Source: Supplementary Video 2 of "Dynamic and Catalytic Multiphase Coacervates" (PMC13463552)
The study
The authors build cell-free droplets from mixed coacervates (liquid phases formed by oppositely charged polymers), including one rich in polyhistidine (pHis), and test how pH affects their organisation and their catalytic activity. No living cells are present.

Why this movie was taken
It follows droplets made from DEAE-dextran/CM-dextran, pLys/pAsp and pHis/pAsp while an enzyme changes the pH. The mixture contains unlabelled glucose oxidase (0.2 mg/mL); adding 15 mM glucose at the edge of the sample starts acid production, taking bulk pH from about 5.7 to about 4.5. Single-panel confocal fluorescence: green is labelled dextran (the legend calls the green phase DEAE-dextran-rich, although its wording leaves the labelled dextran slightly unclear), red is labelled pLys, blue is labelled pHis. White arrows in the first frame mark the green phase. Frames are 2 min apart, with a printed clock from 0 to 60 min. Scale bar 10 µm.

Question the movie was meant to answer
Does the arrangement, number or size of the labelled phases change as the pH falls, and if so when and how?

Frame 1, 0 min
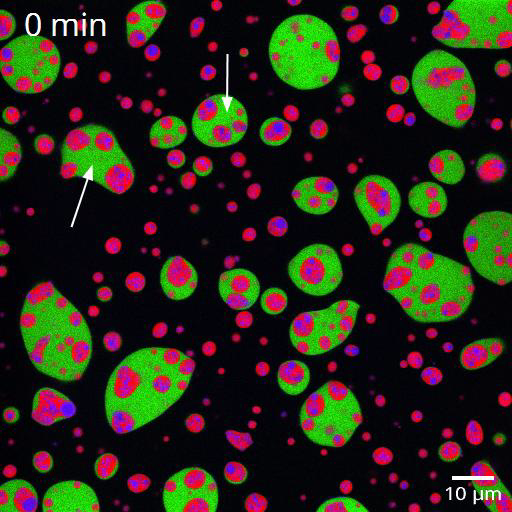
This is a cell-free model of a multi-compartment condensate, in which oppositely charged polymers separate into coexisting liquids, each with its own composition and interfacial tension. The phases nest: large dextran-rich hosts (DEAE-dextran with CM-dextran, presumably) enclose pLys/pAsp domains, and many of those hold compact pHis-rich subdomains. Numerous small pLys- and pHis-containing droplets also sit outside the hosts, some with a thin dextran shell, so the populations have not fully merged.

pHis is the expected pH sensor. Its imidazole side chains typically titrate near pH 6, so at about pH 5.7 it should be only partly charged, while pLys is almost fully charged. That difference probably keeps the two polycations partly demixed: pHis is concentrated in spots but also overlaps pLys in a grainy pattern, which could be real mixing or domains too small to resolve. Many inclusions are round, as expected of liquids, whereas the teardrop and lobed hosts suggest slow relaxation after fusion or pinning to the glass.

Glucose oxidase will oxidise the added glucose to gluconolactone, which hydrolyses to gluconic acid. Acidification should charge pHis further while partly neutralising the carboxylates of pAsp and CM-dextran, testing whether the nested arrangement survives. This frame is the three-phase starting state.

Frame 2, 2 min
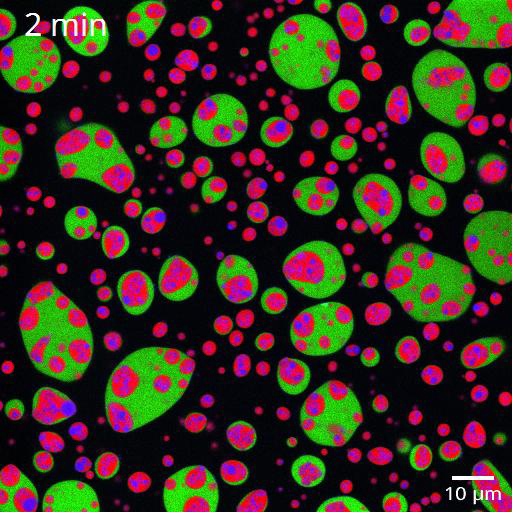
The droplet population is still coarsening and settling, with no sign yet that acid has changed which phase sits inside which. Hosts up to roughly 10 µm across now occupy gaps that were empty, already carrying pLys domains with pHis-rich spots. Their ready-made nesting suggests that they formed above the focal plane and sank or drifted in, rather than nucleating here.

Liquid coalescence continues within the dextran phase: one small central host that held two major pLys/pHis inclusions now has one dominant domain, and a neighbouring host has grown along with its inclusion, probably by fusing with an arriving droplet. A lobed host has rounded toward an ellipse, so interfacial tension can reshape it within two minutes. Several larger teardrops barely changed, which favours pinning to the glass for those.

pHis spots remain distinct inside the pLys domains. Either bulk pH has fallen little so far, or this early drop leaves the demixing intact; the images cannot separate the two.

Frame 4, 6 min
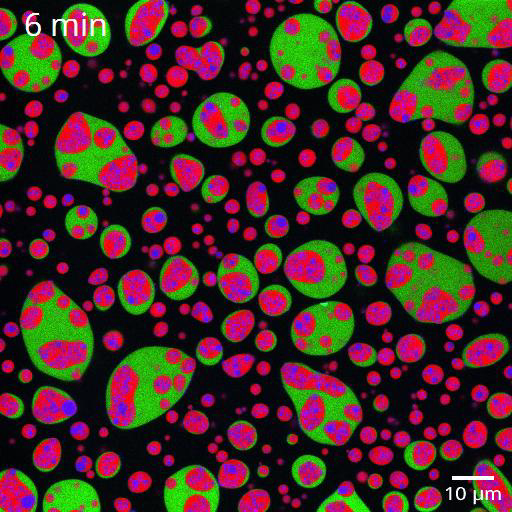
The droplets are coarsening at two levels, with dextran-rich hosts fusing with neighbours while the pLys/pAsp domains inside them merge. One lower host has joined an adjacent smaller host into a long teardrop that still carries several separate pLys domains. The host that gained a neighbour by 4 min still has a concave flank, so shape relaxation after fusion takes minutes, probably through viscosity, wetting of the glass or both.

Internal merging does not require host fusion: two large lower-left hosts keep nearly the same outline while their pLys domains join into elongated ones, and another host gathers several inclusions into one broad domain. Outside, a lobed cluster of pLys/pHis droplets is caught mid-fusion.

Fewer, larger domains therefore appear without any change in nesting: dextran still surrounds pLys, and compact pHis-rich spots persist within pLys. Ordinary coalescence can explain this coarsening; whether early acidification speeds it cannot be told without a no-glucose control.

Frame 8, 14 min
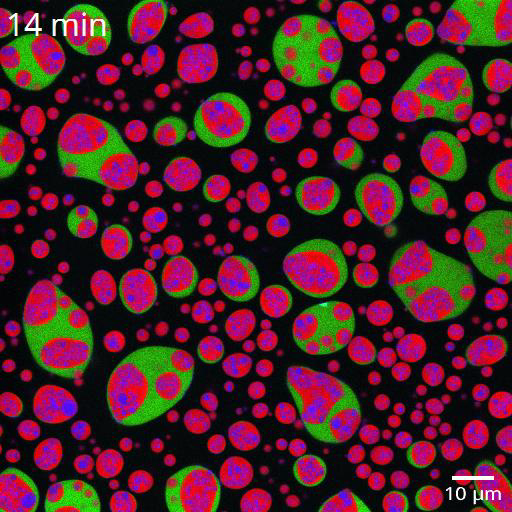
Coalescence and an early loss of dextran are both refilling the hosts with pLys. pLys/pAsp domains merge inside hosts that mostly keep their outlines. In one round host, a slender domain broadens by 12 min and has absorbed the remaining small inclusions by 14 min. Several distinct pHis spots survive within the merged domain, so pHis mixing or fusion lags behind pLys fusion. The long teardrop joins two of its domains only after 12 min. Outside, the lobed pLys/pHis cluster compacts by 8 min but remains squarish, consistent with pinning.

The balance between phases is shifting. Dextran's share of the field falls steadily, from about 21% at 6 min to 14%, and many smaller droplets carry thinner shells, some barely detectable. In the largest round host, dextran cross-section falls by about a quarter while the outline shrinks by only some 7%, because its pLys domains grow. Fusion with dextran-poor droplets and inclusions moving into the focal plane explain part of this. The dextran signal in the surrounding solution also rises, which suggests that some polymer is already leaving for the solution, although haze from crowding droplets could add to it. The nesting order is still intact.

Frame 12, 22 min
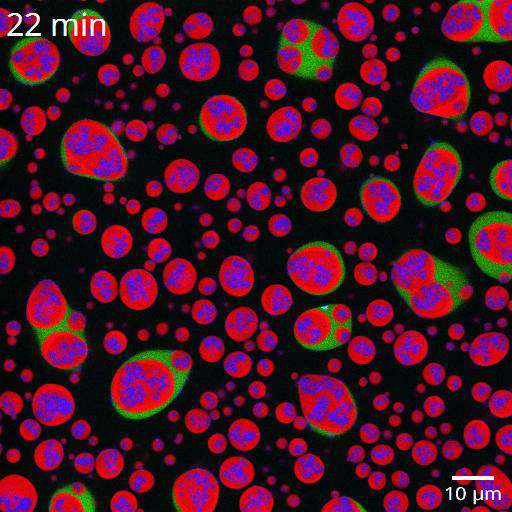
The dextran phase is now dissolving, which strengthens the 14 min suggestion that it is leaving. Small hosts lose nearly all visible dextran while their pLys/pHis cores stay in place, and large hosts shrink around theirs. Dextran's share of the field drops from about 14% to 4%, while its signal in the surrounding solution is higher than at any earlier time. That argues for release rather than bleaching, quenching or refocusing. DEAE-dextran is probably losing its polyanion partner, either because CM-dextran's carboxylates become protonated or because CM-dextran pairs with pLys instead. In a related droplet, a DEAE-dextran/glucose oxidase shell around pLys/ATP was likewise absent at lower pH, where the pLys core remained (PMC8179374). Small hosts may clear first because they have more surface per volume.

As hosts shrink, their pLys domains are brought together: in two large teardrops, separate domains become one only between 20 and 22 min.

Within pLys, the grainy overlap resolves into broad, irregular pHis-rich patches bordered by pLys-rich liquid nearly free of pHis, while compact pHis spots lose prominence. Unequal charge alone, my starting idea, does not explain this sharper demixing; more charged pHis may instead bind pAsp more strongly. The ragged patches suggest ongoing demixing or a viscous pHis phase.

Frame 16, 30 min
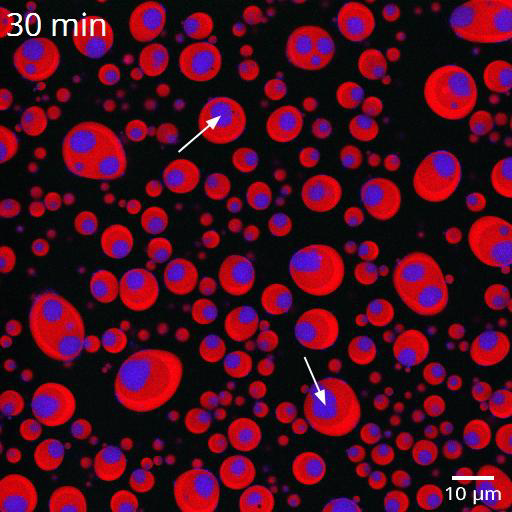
The dextran phase is lost, yet the larger droplets still hold three liquids, because pLys now forms two phases and pHis is collecting into compact compartments. Dextran disappears from the remaining hosts by 28 min, with a thick-shelled one near the edge clearing last, as expected if larger reservoirs dissolve more slowly. As dextran vanishes, the pLys domains it held apart fuse: one host with four becomes a single droplet by about 24 to 26 min. Former teardrops relax toward ovals, so any pinning to the glass is at least partly released.

The ragged pHis patches coarsen into smooth, often off-centre domains, first in small droplets and by 30 min in most large ones, some of which keep two or three. This supports a slow but liquid pHis phase. Droplets already free of visible dextran do the same, so shell loss is not the immediate trigger; greater pHis charging probably strengthens its demixing from pLys.

From about 26 min, a bright pLys layer lies outside a dimmer pLys liquid that surrounds pHis, with a sharp boundary between them. That edge favours a second pLys-rich phase over an effect of optical sectioning. In the study's recordings with labelled CM-dextran, CM-dextran sits in such an outer pLys-rich layer at about pH 4.5, so it has probably joined pLys here as DEAE-dextran left.

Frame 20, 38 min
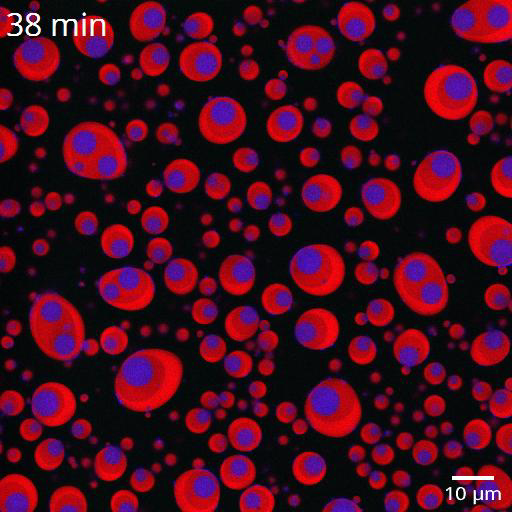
The droplets are now relaxing into a nested three-liquid arrangement: a bright pLys phase outside, a dimmer pLys phase within it and pHis in the dimmer one. No visible dextran returns. Interfacial tension rounds the remaining irregular pHis domains, as in the largest lower-left droplet, and small pHis satellites disappear in two upper droplets by about 34 to 36 min, probably by fusion or by transfer of material into the larger domain.

Coalescence is now limited mainly by contact. Two neighbouring droplets sit side by side until 36 min, then appear as one ellipse at 38 min; their pLys liquid has joined within one interval while their two pHis domains remain separate. Several other droplets also keep two or three pHis domains throughout, so pHis fusion lags behind pLys fusion, probably because these domains must first meet within a viscous liquid.

The boundary between the two pLys phases sharpens, leaving a persistent bright crescent where pHis is off-centre. In the largest lower-left droplet, the brightness ratio between them rises from about 1.18 to 1.25 while droplet area stays near 200 µm², so the polymers are still redistributing inside the droplet. The outer phase probably contains CM-dextran, as other recordings of this system indicate, but that polymer is unlabelled here.

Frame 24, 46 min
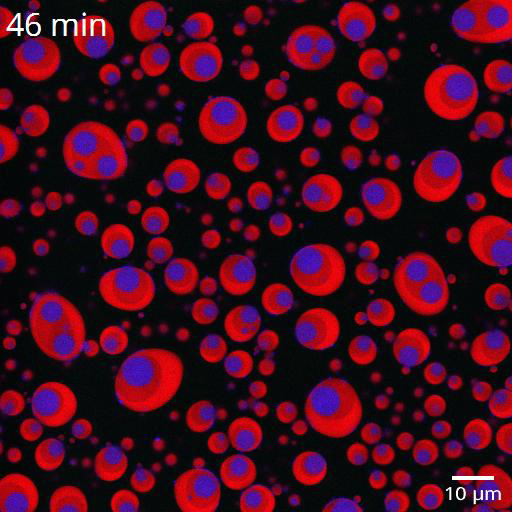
The nesting order is steady, but the droplets are not at rest: the bright outer pLys phase is expanding at the expense of the dimmer one. In the largest lower-left droplet, the outer phase grows from about 45% to 52% of the pHis-free cross-section over eight minutes, with total area unchanged, and several other large droplets follow. This is transfer between phases rather than coalescence, driven by continuing acidification or by slow equilibration.

Local fusion continues as well. In an elliptical droplet left of centre, two pHis domains are separate at 42 min and one compact domain by 44 min, so pHis is still liquid enough to fuse and round within one interval. Meeting therefore seems to be the slow step, since several other droplets keep two or three separate pHis domains throughout.

Between 44 and 46 min, a pair of small droplets disappears as an adjacent droplet enlarges and shifts toward their position. Another droplet gains a small pHis spot by 40 min and a second by 46 min, the second just as a small droplet touching it vanishes, so fusion probably delivers pHis.

The largest egg-shaped and elliptical droplets barely move or round over eight minutes, so many probably still adhere to the glass. Their persistent bright crescents make a brief mixing transient unlikely.

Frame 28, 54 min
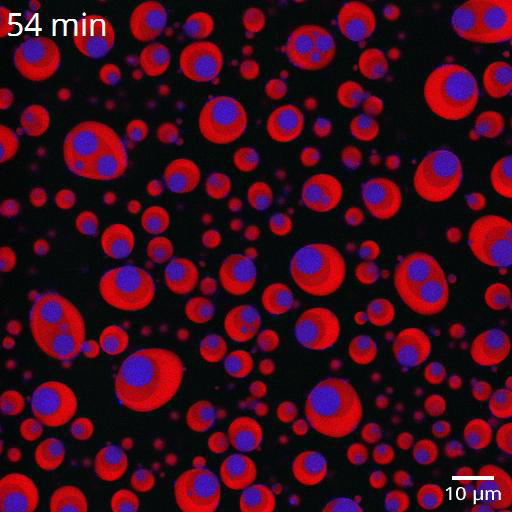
The nesting order holds, with pHis inside dim pLys inside bright pLys, but material still moves between the liquids. Visible dextran stays absent and the large droplets keep their outlines, while the bright outer pLys phase continues to gain on the dimmer one; in one mid-sized droplet near the centre it goes from roughly 52% to 61% of the pHis-free cross-section. Whether more acid or slow equilibration drives this is unclear, because pH itself is not reported here.

The remaining coarsening of whole droplets comes mainly from small ones. Between 50 and 52 min, four neighbours near the left edge give way to two larger, round droplets, most simply explained by two pairwise fusions. Small free pLys-rich droplets are therefore still fluid and can fuse and round within one interval.

Some pHis domains are drawing together without yet joining. In the elliptical droplet toward the right, the gap between two pHis domains narrows from about 1.4 to 1.0 µm. This slow approach through pLys liquid supports the view that meeting is the slow step, and perhaps reflects shrinkage of the dim phase that holds them.

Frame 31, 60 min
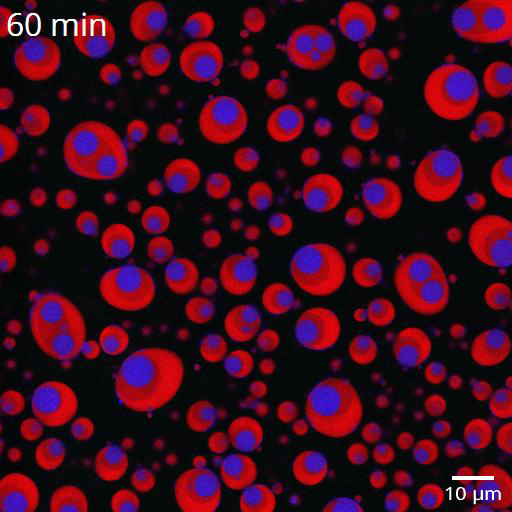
The three-liquid nesting holds to the end, while pHis keeps coarsening and the bright outer pLys phase keeps spreading. Between 54 and 56 min, a mid-sized droplet right of centre turns two touching pHis domains into one, and in another the two small satellites merge by 58 min while the larger domain stays apart. The satellite in the large upper-left droplet is gone by 60 min, probably by fusion, although transfer of material or a shift out of the section is possible.

Two small neighbours right of centre show the order of relaxation: their pLys liquid is one round droplet by 56 min, whereas pHis looks irregular then and compact at 58 min. The pair in the right-hand elliptical droplet is still approaching, with a gap of about 0.8 µm, so its failure to fuse needs no barrier beyond slow movement. A tight pHis cluster in an upper droplet also stays unjoined, which could reflect a slowly draining pLys film.

Overall, acidification accompanied loss of the dextran phase by about 28 min, sharper pLys/pHis demixing and separation of pLys into two phases. pHis coarsening afterwards looks ordinary, but growth of the outer pLys phase, to about 58% of the pHis-free section in the largest lower-left droplet, shows that composition was still changing.

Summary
This cell-free system sorts oppositely charged polymers into coexisting liquids, and the falling pH probably changes which polymers pair. At 0 min, dextran-rich hosts enclose pLys domains that overlap with pHis and contain compact pHis spots. Through 14 min, droplets settle into view and coalesce, pLys domains inside hosts become fewer and larger, and the dextran share of the field already falls. By 22 min the dextran phase is clearly dissolving around its pLys/pHis contents, small hosts first, and it is gone by about 28 min. The dextran signal in the surrounding solution rises meanwhile, so the polymer is released. pLys domains that dextran had separated then fuse. pHis demixes from pLys into ragged patches by 22 min and into smooth, often off-centre domains by 30 min. From about 26 min pLys itself forms a bright outer phase and a dimmer inner one around pHis. Until 60 min this nesting holds, with the outer pLys phase slowly growing and occasional fusion.

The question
Yes: the arrangement changes, but larger droplets go from one set of three liquids to another. Dextran still hosts pLys at 0 and 6 min, covers about 14% of the field at 14 min and 4% at 22 min, and is absent at 30 min. It is replaced by two pLys-rich phases, bright outside dim, with pHis innermost. pHis gathers into fewer, more compact domains per droplet. Whole-droplet counts are less informative because settling and fusion change them too; they fall from about 200 at 30 min to 160 at 60 min. The movie answers arrangement and timing clearly, but cause only partly: local pH is not shown, and there is no no-glucose control. Companion recordings in which enzyme raises the pH run the other way, from nested pLys phases to a separate dextran phase, which supports pH as the driver. Rising signal in the solution and shrinking hosts argue against dye quenching as the main explanation for dextran loss.

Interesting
First, the bright outer pLys layer behaves as a second pLys-rich phase. With labelled CM-dextran, another recording of this study places CM-dextran in such a layer at about pH 4.5, while the labelled dextran here leaves. DEAE-dextran probably departs as CM-dextran changes partner to pLys. I am confident of the extra phase, less so of how the exchange happens. Labelling both dextrans and pAsp together during acidification would test it.

Second, that outer phase keeps growing at constant droplet size, from about 43% to 58% of the pHis-free section in one large droplet between 30 and 60 min. Continuing acidification or slow equilibration could drive it. Stopping the enzyme midway, or holding the pH with buffer, would separate these.

Third, pHis demixes more sharply when acid should make its charge more like that of pLys, so charge mismatch alone cannot explain the separation. Stronger pHis binding to pAsp, leaving pLys to pair with CM-dextran, is a plausible but untested cause. Measuring pAsp partitioning at fixed pH steps would test it.

Some pHis domains remain separate for tens of minutes. One pair spends this time approaching, its gap narrowing from about 2 to 0.8 µm, so slow movement explains much of the delay; fast z-stacks would show whether closer clusters truly touch.

